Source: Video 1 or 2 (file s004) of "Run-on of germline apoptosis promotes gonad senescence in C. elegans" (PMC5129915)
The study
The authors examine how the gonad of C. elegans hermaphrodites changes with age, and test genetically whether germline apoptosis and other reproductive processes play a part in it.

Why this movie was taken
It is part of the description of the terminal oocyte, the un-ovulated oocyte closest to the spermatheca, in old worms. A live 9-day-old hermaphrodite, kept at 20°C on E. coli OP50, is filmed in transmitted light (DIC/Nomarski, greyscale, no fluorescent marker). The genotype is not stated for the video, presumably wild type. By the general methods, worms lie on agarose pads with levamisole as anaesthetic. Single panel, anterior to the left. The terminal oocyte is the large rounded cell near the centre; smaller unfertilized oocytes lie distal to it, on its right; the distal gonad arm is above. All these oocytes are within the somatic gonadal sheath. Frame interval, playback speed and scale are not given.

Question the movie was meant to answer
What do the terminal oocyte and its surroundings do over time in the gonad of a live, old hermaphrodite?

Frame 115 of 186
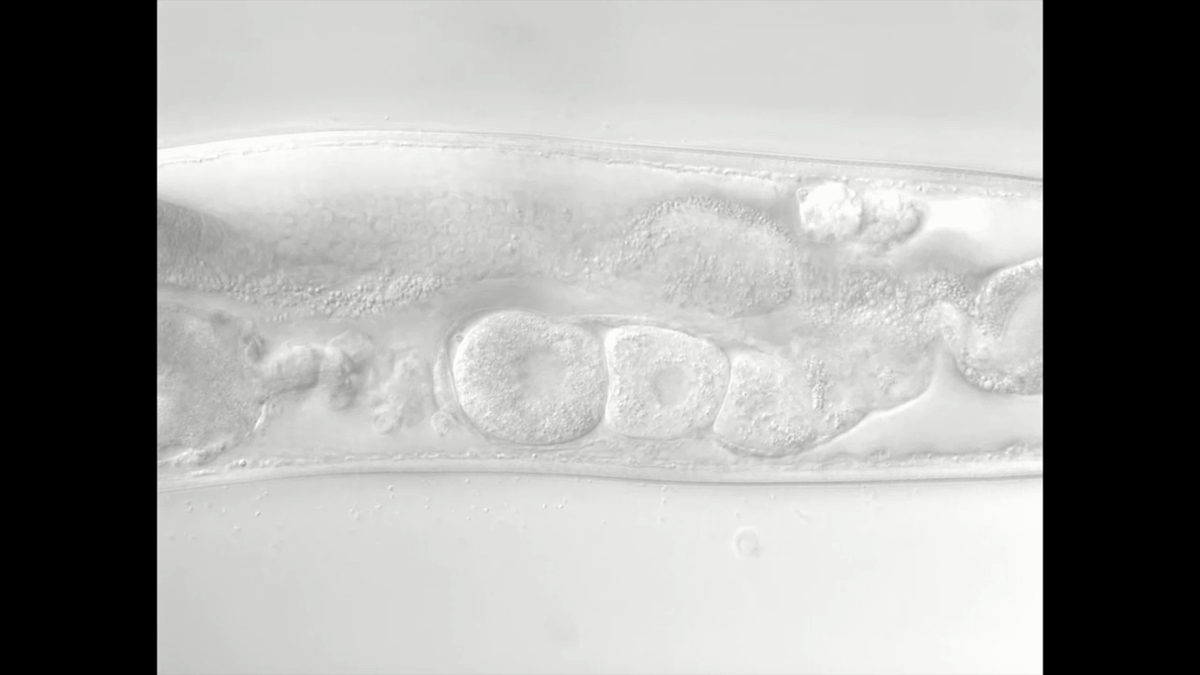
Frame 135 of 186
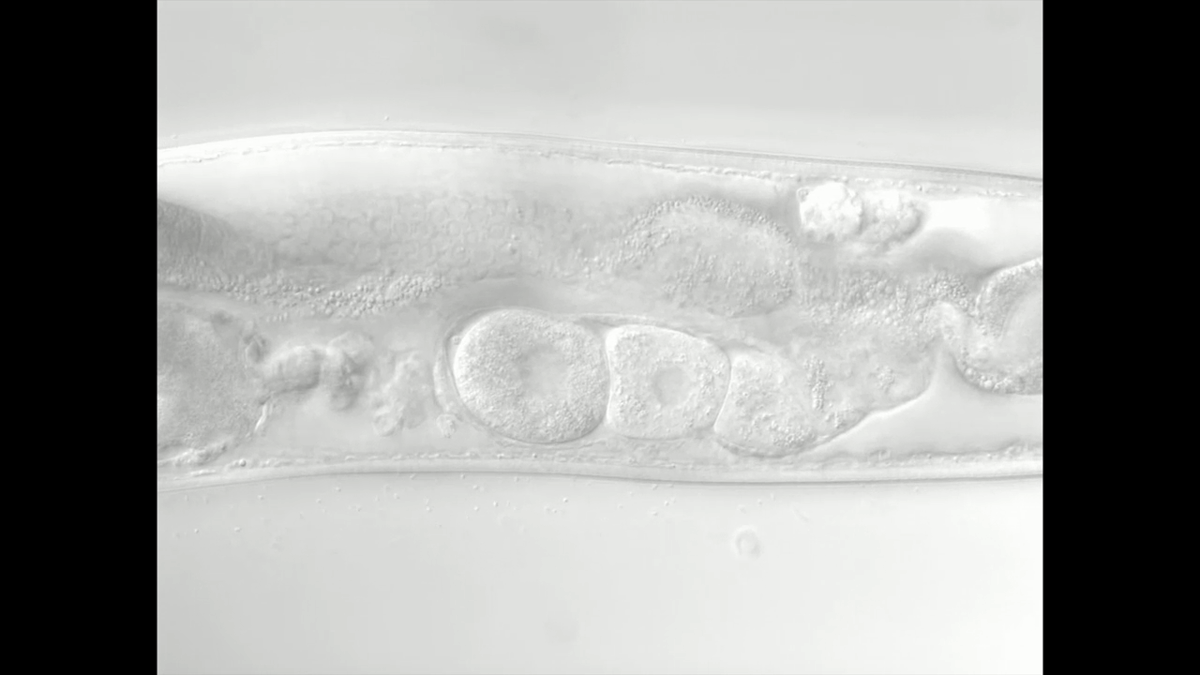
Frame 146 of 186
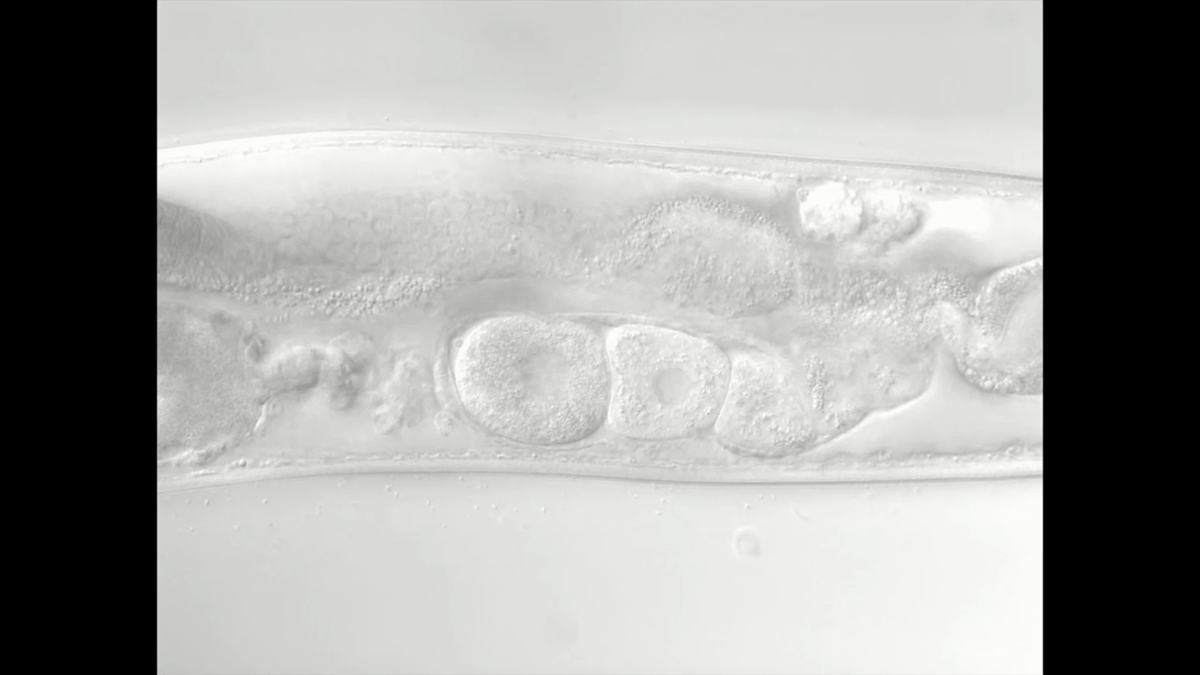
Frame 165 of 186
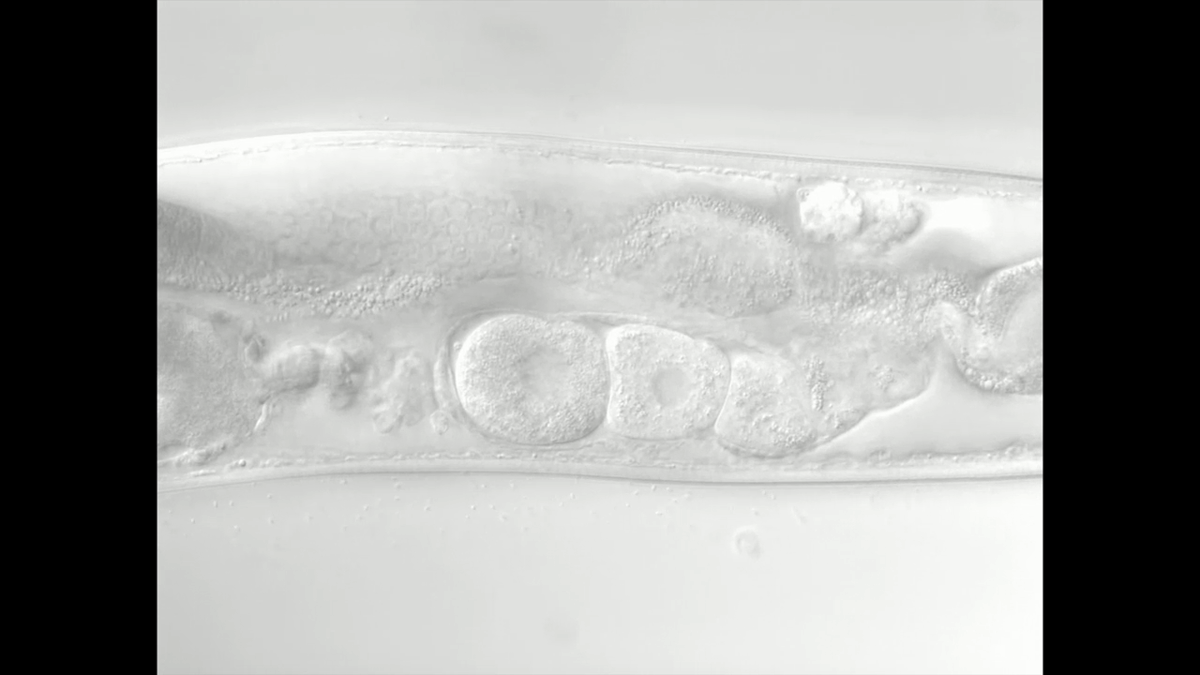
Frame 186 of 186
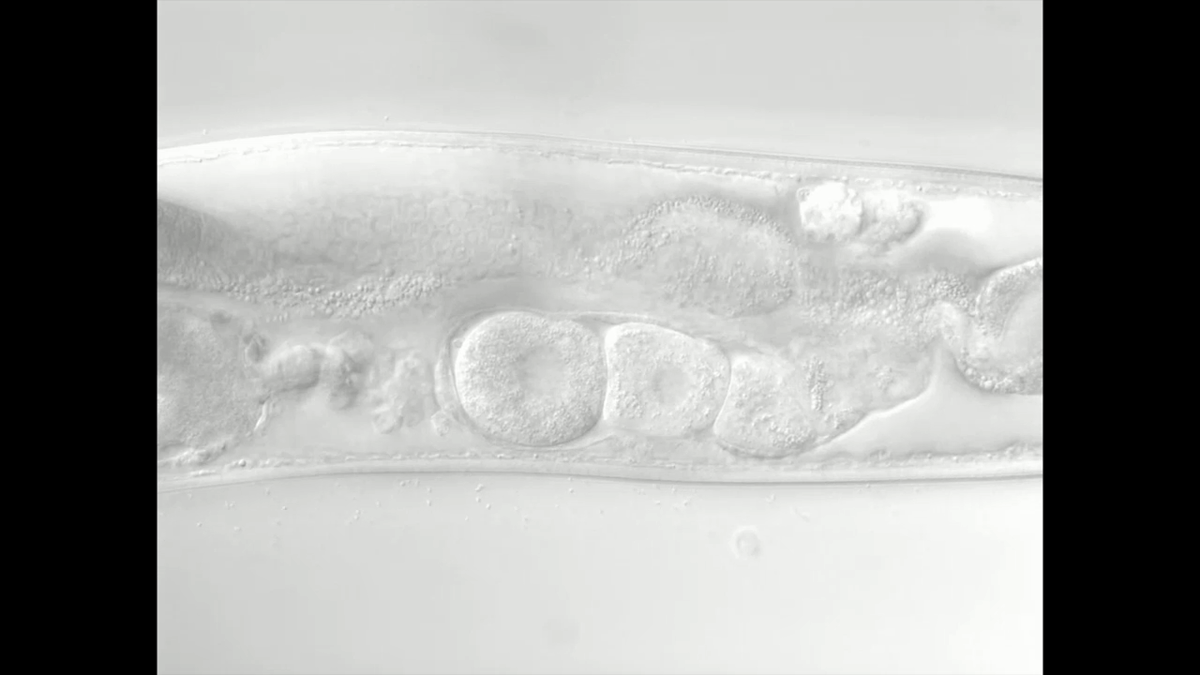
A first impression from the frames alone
A furrow-like notch forms in the oocyte surface, outlasts the pull, then largely smooths as the cell rounds. Seen: a shallow dent appears around frame 143 after the second pull, is a clear notch by 154-164, persists to about 180 and is nearly smoothed at 186. The sheath bridges over the notch instead of dipping into it. Inference: a local actomyosin band in the oocyte cortex could hold it, resembling an abortive or pseudocleavage furrow. Established: unfertilized oocytes that mature can enter endomitotic cycles without productive cytokinesis. If the notch is cortical, the retained oocyte may have left prophase arrest while still in the gonad. A sheath strand out of focus is the main alternative.

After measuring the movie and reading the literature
An old worm's twitching oocyte is dented twice
In one old worm, a retained egg cell gains a small dent at about the same spot twice, each time during a sudden movement of the surrounding tissue, which suggests a mechanical cause, although three other movements made no dent and the cause was not tested.

The cause of this notch cannot be tested here: the movie is one focal plane of one worm, with no marker for sheath, membrane, myosin or chromatin. My outline measurement also lacks a valid control, because the trace meant for the lower edge followed the body wall. What follows concerns one oocyte.

A terminal oocyte trapped in an old gonad is wrapped by a contractile sheath. The first reader saw a notch in its upper surface late in the movie and proposed a cortical furrow, perhaps an abortive division. A small notch is indeed visible from about frame 143 to 180, while the worm body is still and focus is steady. Its absolute depth is unreliable: the trace gives 4.4 px both at 149-180 and at 1-10, where I see no clear notch. The sudden jumps are better evidence.

There are two jumps, not one. A similar dent appears at 71-74 and lasts to about 134; the surface is smooth at 136-141; the second appears at 143-144 at almost the same place. Counting bursts of oocyte movement gives five. The dent deepens after two, disappears in one and does not change after two. Thus both onsets fall in movements, but most movements do not cause a dent, and the second pull actually removed the first one. The late notch accompanies a separate movement at 141-145, when the spermathecal half drops 4-5 px and the shoulder only about 1 px. That displacement persists with the notch.

A line, probably sheath, meets the surface at the notch in both episodes, so free bridging over it is doubtful. But contact also exists at 138-141 without a dent. In the first episode the surface moves in more than its flanks; in the second the net inward motion is only about 0.4 px, more like a wrinkle beside a lowered crown. I therefore claim only a passive mechanical dent or crease, likely but unproven. Cell rotation revealing an existing crease is the main rival.

A furrow is unlikely: no ingression is seen, onset is tied to tissue movement, and a clear nuclear area persists. Final smoothing is uncertain because of a codec refresh at 181-182 and a new movement at 184.

The other movie shows no such notch by eye, a weak negative. The source paper already reports sheath-driven twitching; its Figures 1, 5 and 6 do not show a dent. What remains new is a small unreported shape detail of a reported phenomenon.

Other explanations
1. Focus change or rotation of the oocyte that brings an existing crease or overlying strand into view, about 13%. For: single plane; granules under the first notch change abruptly at 72-80; movement-linked onsets fit this too. Against: sharpness of sheath, neighbour and granules changes little after frame 60, which does not exclude rotation.
2. Cortical actomyosin furrow (pseudocleavage/abortive cytokinesis), about 5%. For: local; the second notch persists about 35 frames; weak measured pressing in episode 2. Against: onset within about 4 frames during tissue movement in 2 of 2 episodes; loss in a movement; no ingression seen; a clear nuclear area persists with a nucleolus-like body at 50-54. Maturation before filming is not excluded. Test needed: myosin/membrane/histone imaging; cannot be run.
3. Compression or tracing artefact, about 4%. For: refreshes at 91 and 181, unstable trace. Against: visible by eye, and neither onset coincides with a refresh.

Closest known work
PMC5129915 (source, opened): nearest. Same movie, sheath contractions move the terminal oocyte; the dent is not described. Left as new: a small, twice-seen dent in 1 oocyte, cause untested.
PMC6473838 (opened): review; contractile proximal sheath cells push and pull the oocyte. Same force source, ovulating gonad, no dents in passages read.
PMC5148669 (opened): DIC of ovulation; nuclear envelope breakdown and rounding precede sheath-driven ovulation. No notch in passages read.
PMC5998035 (opened): uterine unfertilized oocytes have DNA replication and envelope breakdown without karyokinesis or cytokinesis. Different site, no furrow in passages read.
PMC3378273 (opened): endoreduplicating oocytes in old gonads, mostly uterine; no furrow in passages read.
PMC7571700 (abstract opening only): title reports membrane ingression throughout the oocyte cortex in CLS-2-deficient meiotic oocytes; different context.

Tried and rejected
Two outline traces followed the sheath line and were discarded. The constrained trace supports the jumps but not absolute depth. The lower-edge control trace failed by locking onto the body wall. Debris registration was unstable. The optical-flow point marked bodywall drifted in x, so phase correlation was used as the stationary control. The idea that every contraction dents the oocyte was rejected: 2 of 5. My earlier wording that the sheath presses the dent in was narrowed to a mechanical dent or crease. No physical time or length scale is available.

